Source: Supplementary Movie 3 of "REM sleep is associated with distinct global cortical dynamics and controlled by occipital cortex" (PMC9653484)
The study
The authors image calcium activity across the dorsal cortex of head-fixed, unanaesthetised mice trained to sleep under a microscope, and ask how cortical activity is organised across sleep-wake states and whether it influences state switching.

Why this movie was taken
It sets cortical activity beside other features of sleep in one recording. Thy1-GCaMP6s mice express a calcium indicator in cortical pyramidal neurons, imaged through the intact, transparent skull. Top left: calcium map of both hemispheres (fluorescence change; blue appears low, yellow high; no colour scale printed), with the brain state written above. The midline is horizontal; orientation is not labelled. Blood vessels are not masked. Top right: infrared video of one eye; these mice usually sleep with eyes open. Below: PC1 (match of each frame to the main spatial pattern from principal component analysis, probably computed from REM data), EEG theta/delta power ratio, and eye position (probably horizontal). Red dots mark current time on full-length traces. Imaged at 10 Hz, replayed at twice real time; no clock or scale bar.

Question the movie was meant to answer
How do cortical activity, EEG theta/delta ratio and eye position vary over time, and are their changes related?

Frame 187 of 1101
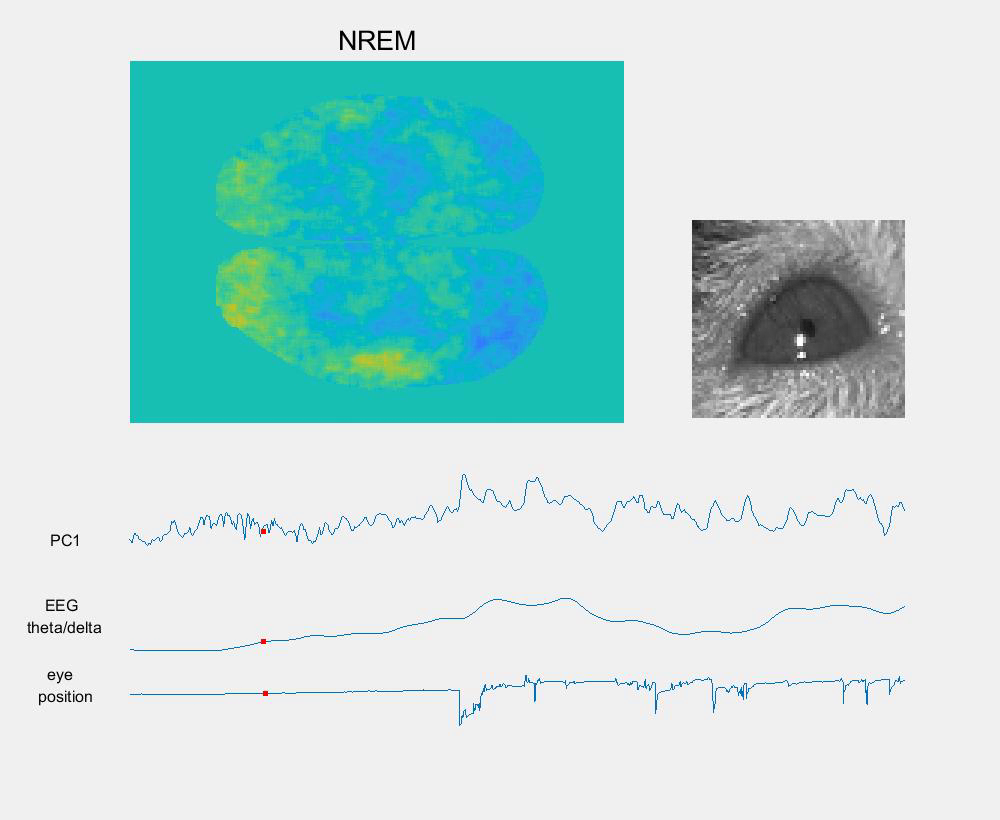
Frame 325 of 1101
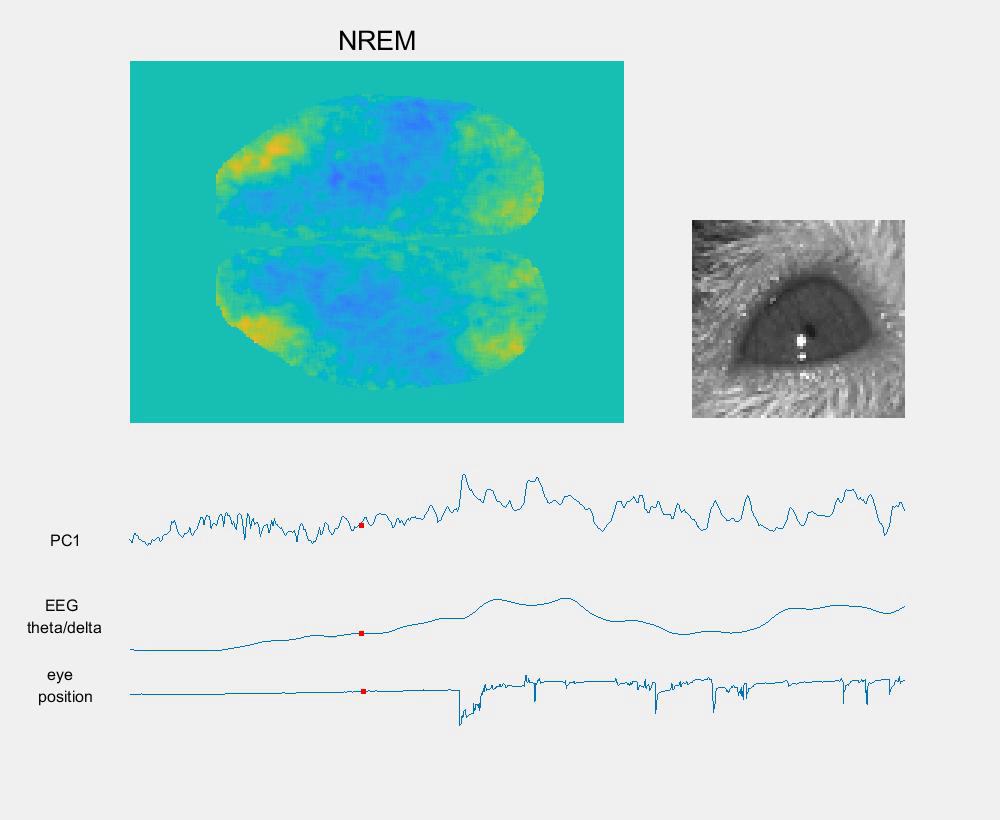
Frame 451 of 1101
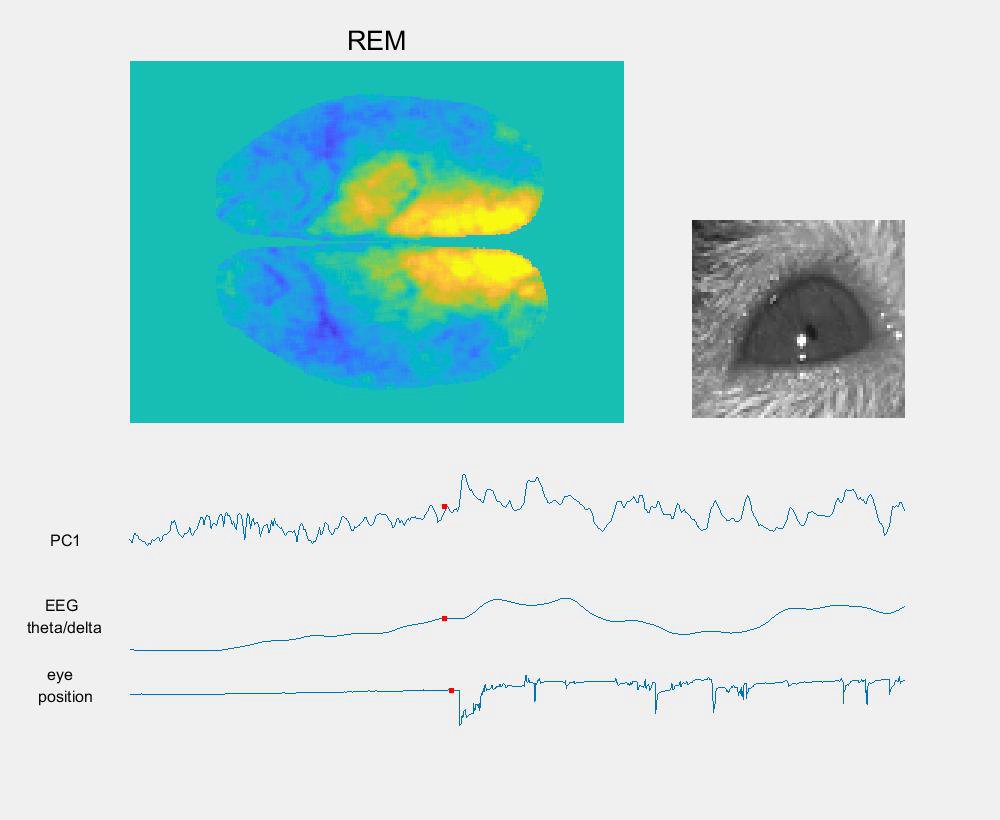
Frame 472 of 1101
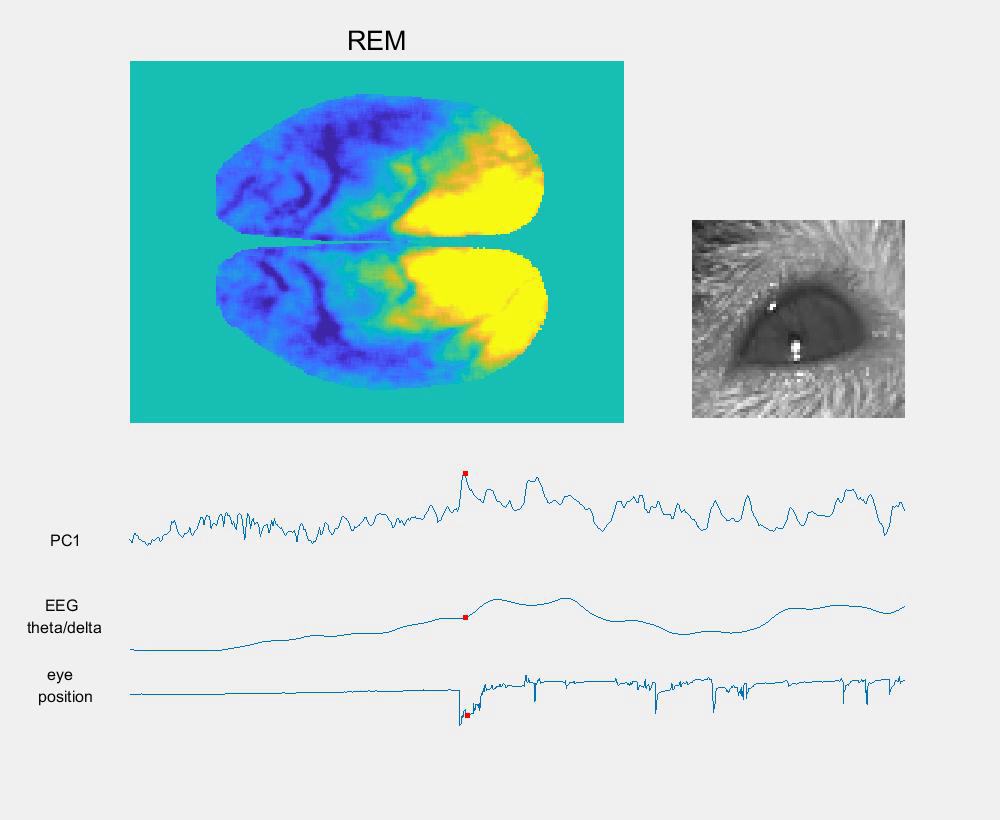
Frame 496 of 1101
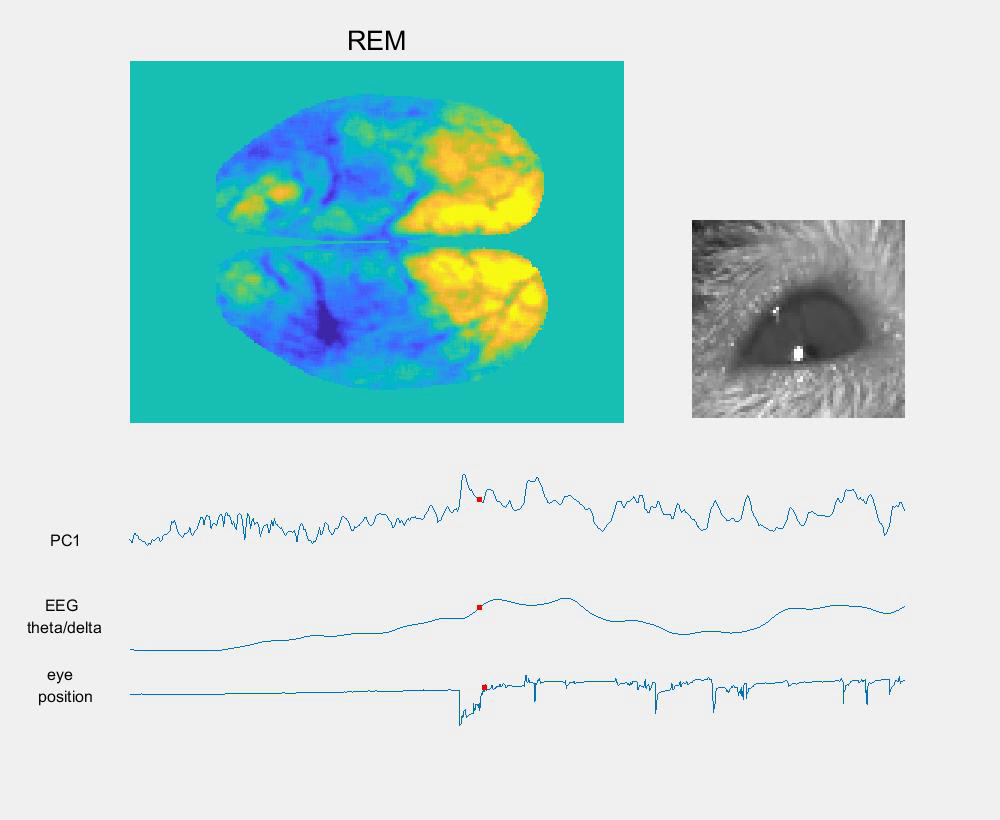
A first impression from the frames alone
The REM-like retrosplenial mode appears in fragments during late NREM, before the REM label and before any eye movement. Seen: a confined posteromedial pair lights up while the label is still NREM (283, 314). One-sided or uneven posteromedial activity spans the label change (346, 377, 408), and a strong paired core is present by 451. The eye is still throughout. Similar but briefer episodes occur near 63 and 126, so posteromedial activity alone does not predict the switch. Inference: the posterior network may enter the REM pattern in steps before the rest of the brain is scored as REM. It could be an early marker of the switch or part of its cause. Alternatively, the EEG-based label and the smoothed ratio may simply lag the true switch.

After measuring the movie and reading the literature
Brief REM-like brain patterns before dream sleep begins
In this one sleeping mouse, the rear-midline cortex briefly shows the pattern typical of REM (dream) sleep many times before REM is scored and before the eyes move, but no more often just beforehand; the source paper already describes such episodes and tests their link to REM in many recordings.

What fails comes first. This clip does not show that REM-like activity becomes more frequent as REM approaches, and it cannot test prediction or cause. REM-like frames make up 29% of the last 20 s of NREM and 34% before; the fall in opposing frames, the higher mean match and the upward trend are all within chance (one-tailed P 0.10-0.60). In Movie 2 the pattern follows the REM label by 7 s, though that movie may be spliced.

What is seen is sound. The recomputed REM pattern tracks the plotted PC1 (r=0.99). There are 13 REM-like episodes in 36.6 s of NREM, 6 before the last 20 s and 7 within it, each 0.2-2 s long. The label changes between frames 365 and 367, a sustained match begins at 379, and the eye first moves at 459, about 9 s after the label. So REM-like episodes do precede both the label and the eye movement in this one transition.

Some details were wrong. Frames 283 and 313 are posterior spots combined with frontal activity and match the REM map poorly. The hemispheres rise together; true one-sidedness was 1 of 29 active frames in 190-367. The brighter upper hemisphere is no more marked late than early. Retrosplenial-only fragments were 4 of 8 late episodes against 1 of 5 earlier, too few to separate.

The paper already contains the finding. Fig. 4d appears to plot this recording, with fluctuating PC1 before the REM box. Fig. 5 shows NREM alternating between REM-like and opposing patterns. Fig. 6 reports the pre-REM rise across 15 recordings from 5 mice and more REM-like states before 74 NREM-to-REM than before 85 NREM-to-Wake transitions. Fig. 7 shows that occipital inhibition lowers, and retrosplenial activation raises, NREM-to-REM transitions. The first reader's proposed comparison and optogenetic experiment were therefore essentially done.

Caveats: scoring is in 5-s epochs and theta/delta rises some 21 s before the label, so some late seconds may be intermediate sleep, although the first episodes precede that rise. REM-like activity also rises before microarousals, so it is not specific to REM entry. Global signal removal makes values relative.

Inference, about 90%: these episodes are the REM-like half of ordinary NREM alternation. Nearest other opened paper: PMC13270127, in brainstem. Nothing well supported is left as new.

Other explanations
1. Label lag. For: 5-s scoring epochs; the plotted, visibly smoothed theta/delta ratio has risen by frame 157, some 21 s before the label, so part of 283-367 may be intermediate sleep. Against: similar episodes at 59-65, 99-113 and 127-143, before that rise passes 3 px; in Movie 2 the pattern lags the label. About 40% that it contributes a few seconds; 10% that it is the whole story. Raw EEG/EMG is not available.

2. Infraslow arousal/sigma cycle, not specific to REM. For: the two slow swings in this clip; REM-like activity correlates with sigma power and rises before 64 microarousals, then falls. Against as a sole account: the paper's NREM-to-REM versus NREM-to-Wake difference. About 50% that it explains the clustering here; it is compatible with the best explanation.

3. Global signal removal making relative values. For: global signal was regressed out, the map mean stays near zero, and a reviewer raised it. Against: focal retrosplenial peaks without lateral rise. About 5% for focal peaks.

4. Haemodynamics, pupil or movement. Against: eye still; no vessel-shaped pattern in these NREM frames; pupil and V1 activity are negatively correlated across the transition (Supplementary Fig. 3d,e). No 405-nm channel in this movie. About 5%.

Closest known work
PMC9653484 (source paper, opened): the same phenomenon, metric, population test and optogenetics. Left over: only per-episode detail (confined fragments), unsupported by the counts. 
PMC13270127 (opened, passages): NREM-to-REM transitions preceded by a stronger infraslow component in brainstem populations; same timing idea, brainstem not cortex. Nearest paper other than the source. 
PMC10602053 (opened, passages): prefrontal control of REM in mice; cites the source and Dong et al. 2022 (Nat Neurosci, not opened) for occipital/retrosplenial activation in REM. 
PMC8219679 (search abstract only): hippocampus-retrosplenial interaction in phasic REM, rats; within REM. 
PMC7758068 (search abstract only): neurovascular coupling in head-fixed mouse NREM and REM; haemodynamics.

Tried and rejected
Pre-REM rise in REM-like frames, fall in opponent frames, and upward trend: circular-shift tests within NREM, none supported (P 0.60, 0.10, 0.16). These shifts leave few independent samples in 36.6 s, so the test is weak; it shows that the clip cannot decide, not that no rise exists. One-sided activity and late hemispheric bias: rejected. Frame-wise counts for fragments (15 of 28 against 4 of 17) replaced by episode counts because frames are autocorrelated. Movie 2 as a clean transition: not relied on, possible splice. First map crops misaligned and discarded. Unsmoothed eye-image differences dominated by video noise, replaced. Saturation: <1% high on a partial crop lacking the posterior edge; it clips REM surges.

